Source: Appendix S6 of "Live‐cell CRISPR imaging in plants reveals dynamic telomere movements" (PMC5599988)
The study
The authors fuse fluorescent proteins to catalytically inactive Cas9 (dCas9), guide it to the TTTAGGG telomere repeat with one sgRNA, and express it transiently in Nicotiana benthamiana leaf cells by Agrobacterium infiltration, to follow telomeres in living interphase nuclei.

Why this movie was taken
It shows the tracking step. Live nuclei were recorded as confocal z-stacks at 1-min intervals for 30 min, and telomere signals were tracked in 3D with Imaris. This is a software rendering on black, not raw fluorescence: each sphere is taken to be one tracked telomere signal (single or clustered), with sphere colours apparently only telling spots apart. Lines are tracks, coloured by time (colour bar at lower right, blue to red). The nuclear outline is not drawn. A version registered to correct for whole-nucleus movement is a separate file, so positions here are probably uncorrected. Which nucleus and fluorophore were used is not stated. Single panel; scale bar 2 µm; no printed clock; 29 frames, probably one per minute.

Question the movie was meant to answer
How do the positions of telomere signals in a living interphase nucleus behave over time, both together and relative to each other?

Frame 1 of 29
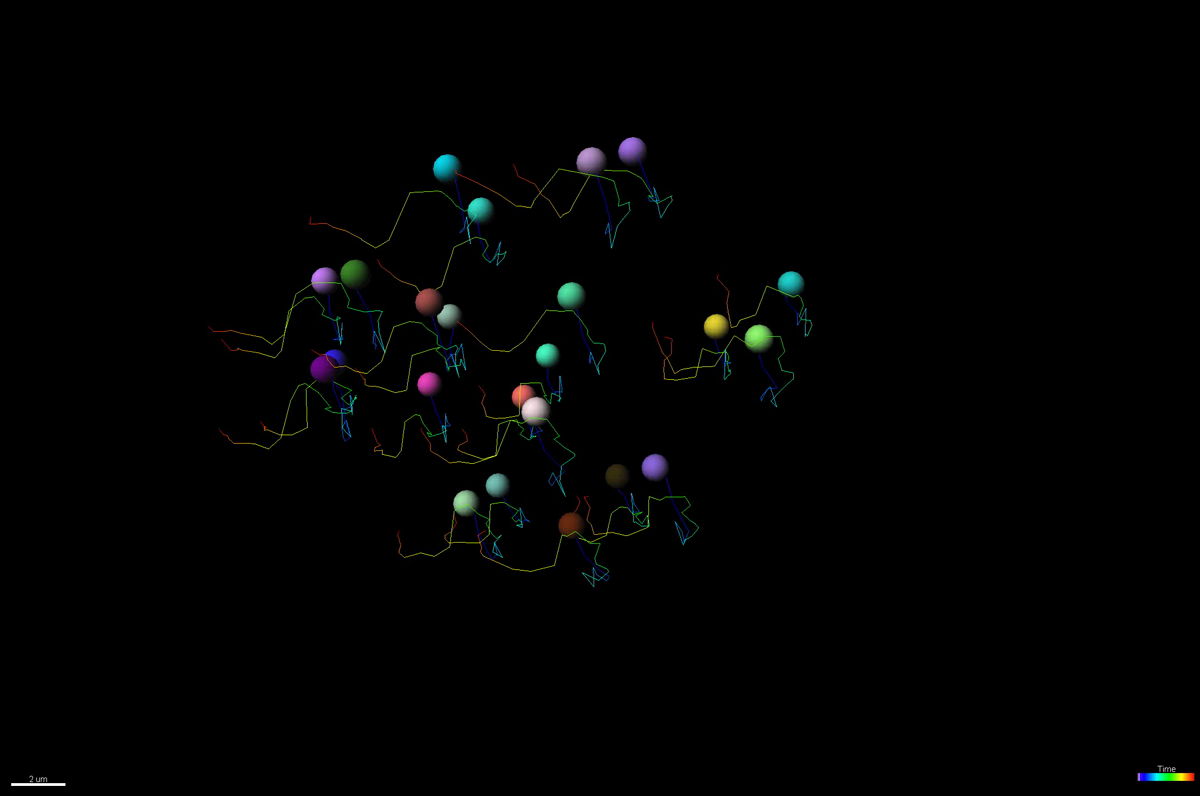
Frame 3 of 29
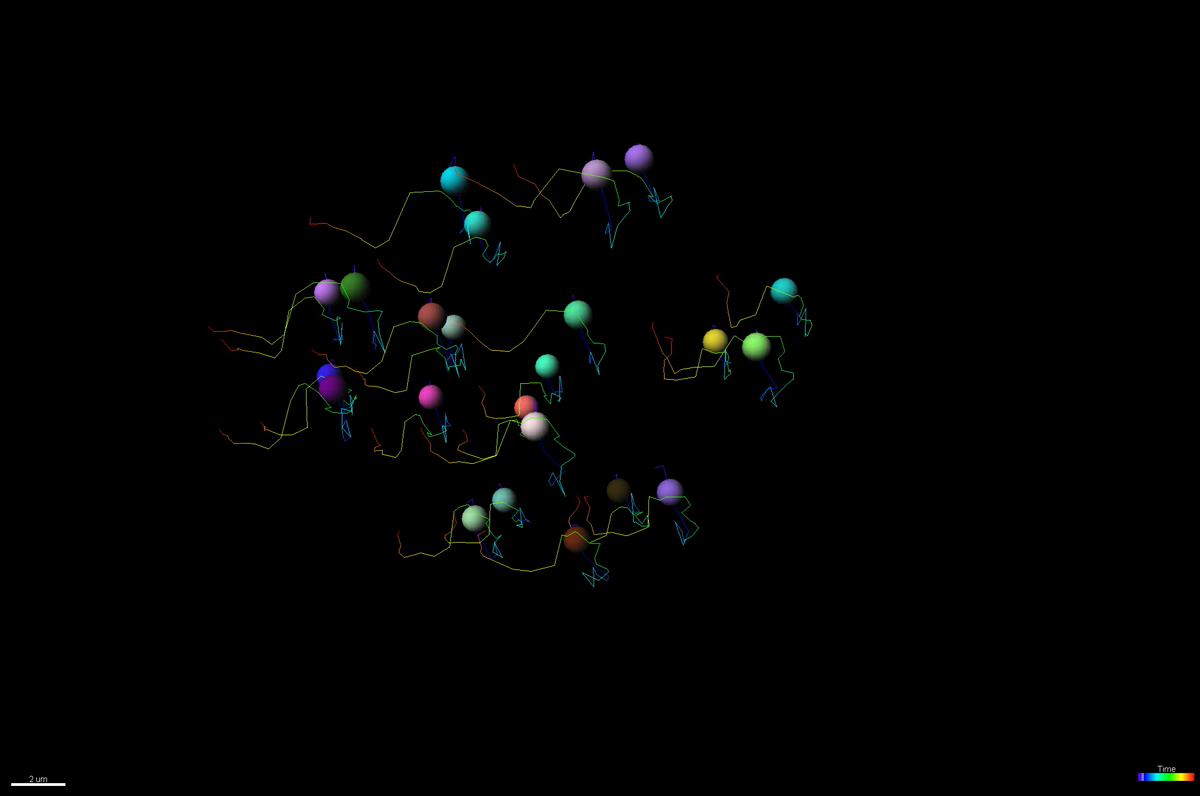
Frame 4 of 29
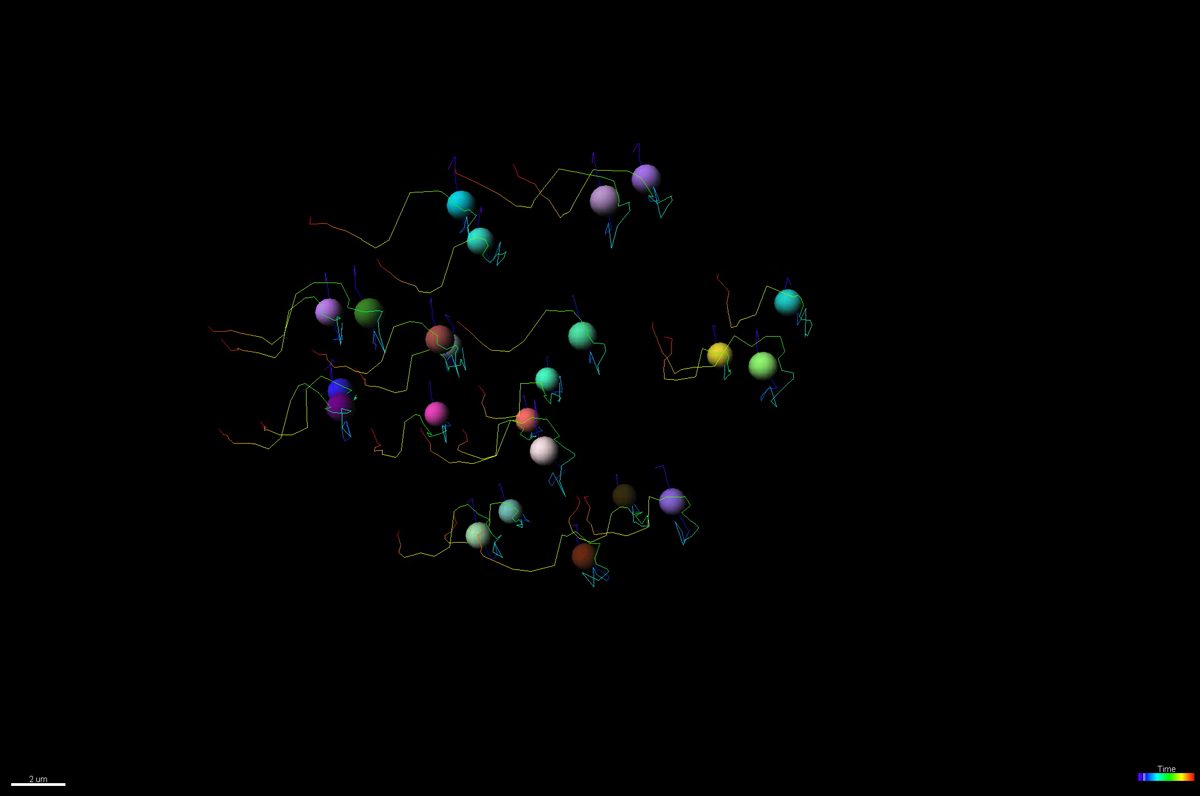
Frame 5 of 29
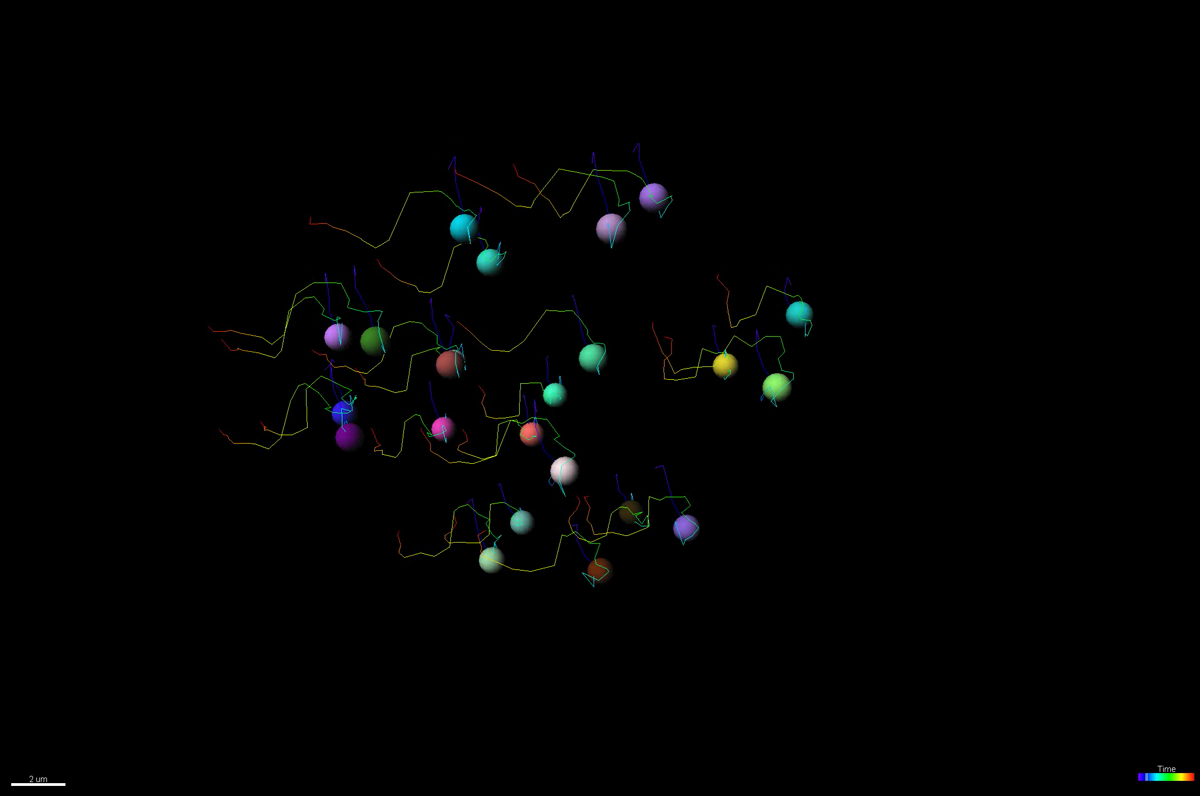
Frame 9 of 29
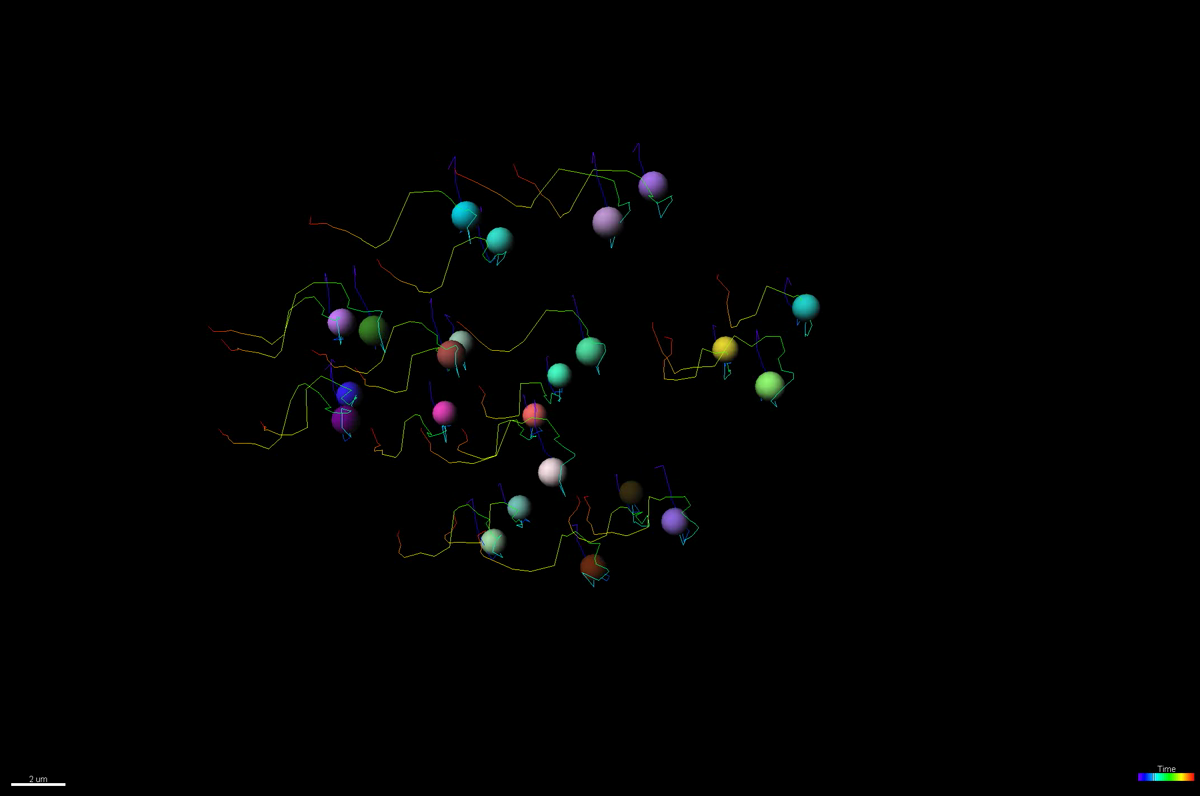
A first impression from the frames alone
The nucleus rolls in the direction it travels, as if it moved over, or were held at, its deep side. Seen: on the first excursion (frames 1-10), near telomeres travel about twice as far as deep ones. In the two central near/deep pairs this is roughly 3.2-3.5 against 1.5-1.8 µm, read by hand. On the later path (frames 10-29), which runs in a very different direction, the same near telomeres again outrun their deep partners by about 2-2.6 to 1. In frames 10-12, and again in 25-29 for the central telomeres, deep ones almost stand still while near ones swing past. Inference: the level of least movement lies at or just below the deep telomeres, not mid-nucleus. That fits a nucleus rolling along a surface, pivoting on a deep-side tether, or dragged on its near face by streaming. The earlier notes treat roll and drift as separate; their coupling in two directions is the new point. Simple perspective is a weak explanation, because sphere diameters differ only about 1.2-fold. Near and deep telomeres move oppositely in frames 5-7 and 12-15, and frame 9 is nearly pure translation, so the coupling is not constant.

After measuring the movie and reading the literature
Drifting plant nucleus tilts loosely along its path
In the one living leaf-cell nucleus examined, the nucleus slid a few micrometres and slowly tipped, often but not always with its upper side leading, and it mostly slid rather than pivoting on its lower side.

This rests on one nucleus, and the proposal that it rolls on or is held at its deep side fails its main test. No movie offers a second unregistered nucleus, a fixed control, real depth coordinates or a cytoskeleton label, so the cause cannot be tested here.

The measurement itself holds. I tracked all 23 spheres. Displacement rises with sphere size in 2 of 2 legs (Spearman 0.90 and 0.86): up to 89 against 41 px over frames 1-10 and roughly 160-170 against 65 px over frames 10-29. The spheres match red spots in the raw movie S4 within a median 1-2 px in 6 of 6 frames, and the traced membrane moves like the average telomere. The lower cell edge moved at most 16 px, the opposite way, while the nucleus moved 60 px down; sideways stage drift has no such control.

Perspective explains part of the ratio, because diameters differ about 1.35 to 1.47-fold, not 1.2-fold. After correction the near side still leads, giving tilts of 6 and 15 degrees if the camera is an ordinary 45 degree one. Much stronger perspective would remove the first tilt. Slice timing explains little.

Does the nucleus tip the way it travels? In the two chosen legs directions agree within 15-17 degrees. Across overlapping windows they agree within 45 degrees in 15 of 20 nine-minute windows, but only 12 of 24 five-minute windows, and agreement depends on the starting frame. Vector correlation is 0.72 at 9 min (p 0.013) and 0.52 at 5 min (p 0.025), but 0.21 at 1 min (p 0.10) and 0.59 at 14 min (p 0.11). Frames 5-7, 7-10 and 20-25 are about 100 degrees off. With at most three separate nine-minute spans, chance alignment is nearly as likely as real coupling.

The pivot is fitted 16-23 um below the telomere centre, beyond the deepest telomere at about 9 um. It falls inside the lower telomere layer in 4 of 20 and 3 of 24 windows. Frames 10-15 are the favourable exception (5.2 um). Rotation is about a quarter of no-slip rolling, on an inferred half-thickness.

The paper says nuclei move in three dimensions and removes translations and rotations. Figure 4, Figure 2 and the supplement do not plot rotation. The nearest opened paper is this source; other papers were checked only by keyword.

Commitment: a sliding nucleus with real slow tilt, possibly aligned with its path. Drag by streaming is untested.

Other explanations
(1) Real tilt and real drift, aligned by chance (0.4). For: 12 of 24 five-min windows aligned, weak per-minute coupling, at most three non-overlapping 9-min spans; starting at other frames, 5 of 7 two-window splits have only 1 of 2 aligned; legs chosen after looking. Against: surrogate tests at 5 and 9 min. (2) Camera perspective of a merely translating nucleus (0.05). Against: sizes differ 1.35-1.47-fold, raw ratios 2-2.6. For: tilt falls to 2.3 and 8.5 deg if depth contrast is the square of that implied by size, and the frame 1-10 effect reverses at the cube. (3) Skew from slices taken at different moments in a stack: velocity alone explains 3 percent of the tilt series, accumulated displacement 32 percent; unlikely alone, may add noise. (4) Stage drift: the lower cell edge shifted 0 to 16 px upward over frames 1-10 while the nucleus went 60 px down, and -12 to +5 px over frames 10-29 (the earlier automatic trace in a check failed in many frames). This tests vertical drift only; the 108 px sideways move has no such control. Drift cannot by itself make tilt. (5) Rolling on, or tether at, the deep face (0.05): pivot within the lower telomere layer in 4 of 20 and 3 of 24 windows. (6) Near-face drag by streaming: compatible, wholly untested. (7) Internal chromatin shear: rigid-fit residual about 4 px rms, 2 px median, so a contribution is possible.

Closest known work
Nearest opened: PMC5599988 (source; results, tracking methods and captions read): same nucleus and movie, translation and rotation acknowledged and removed. What is left as new is only the loose alignment of tilt with travel, in n=1 nucleus. PMC3982112 (plant nuclear movement review; opened by keyword only): plant nuclei are actively moved; no keyword passage on rotation or rolling beyond a streaming reference. PMC5100022 (TALE telomere imaging, Arabidopsis; keyword only): similar labelling of telomeres; no match for rotation, rolling or drift. PMC13224763 (C. elegans nuclear migration review; keyword only): nuclei migrate by motors; no rolling passage found. PMC13680970 (not opened, abstract): indirect movement of organelles in N. benthamiana. Rotation and rolling of migrating nuclei in animal cells is recalled from memory only; my searches did not retrieve such a paper.

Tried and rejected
First circle fit gave no output, replaced in a check. Rigid 3D fit shows tilt, but its depth translation is unreliable because early-frame spheres read about 4 percent smaller, probably compression. Cell-edge trace in a check failed in many frames; repeated with a threshold in a check. Scan-lag model rejected as sole cause. S7 as the same nucleus: 12 of 23 spots against 9 for one random layout, at a scale ratio that looks incompatible with the scale bars; not accepted. Checks that went against my first version: the 5-min alignment is 12 of 24 by direct fits although the correlation was p 0.025, and 9-min alignment depends on the starting frame, so the probabilities were lowered.

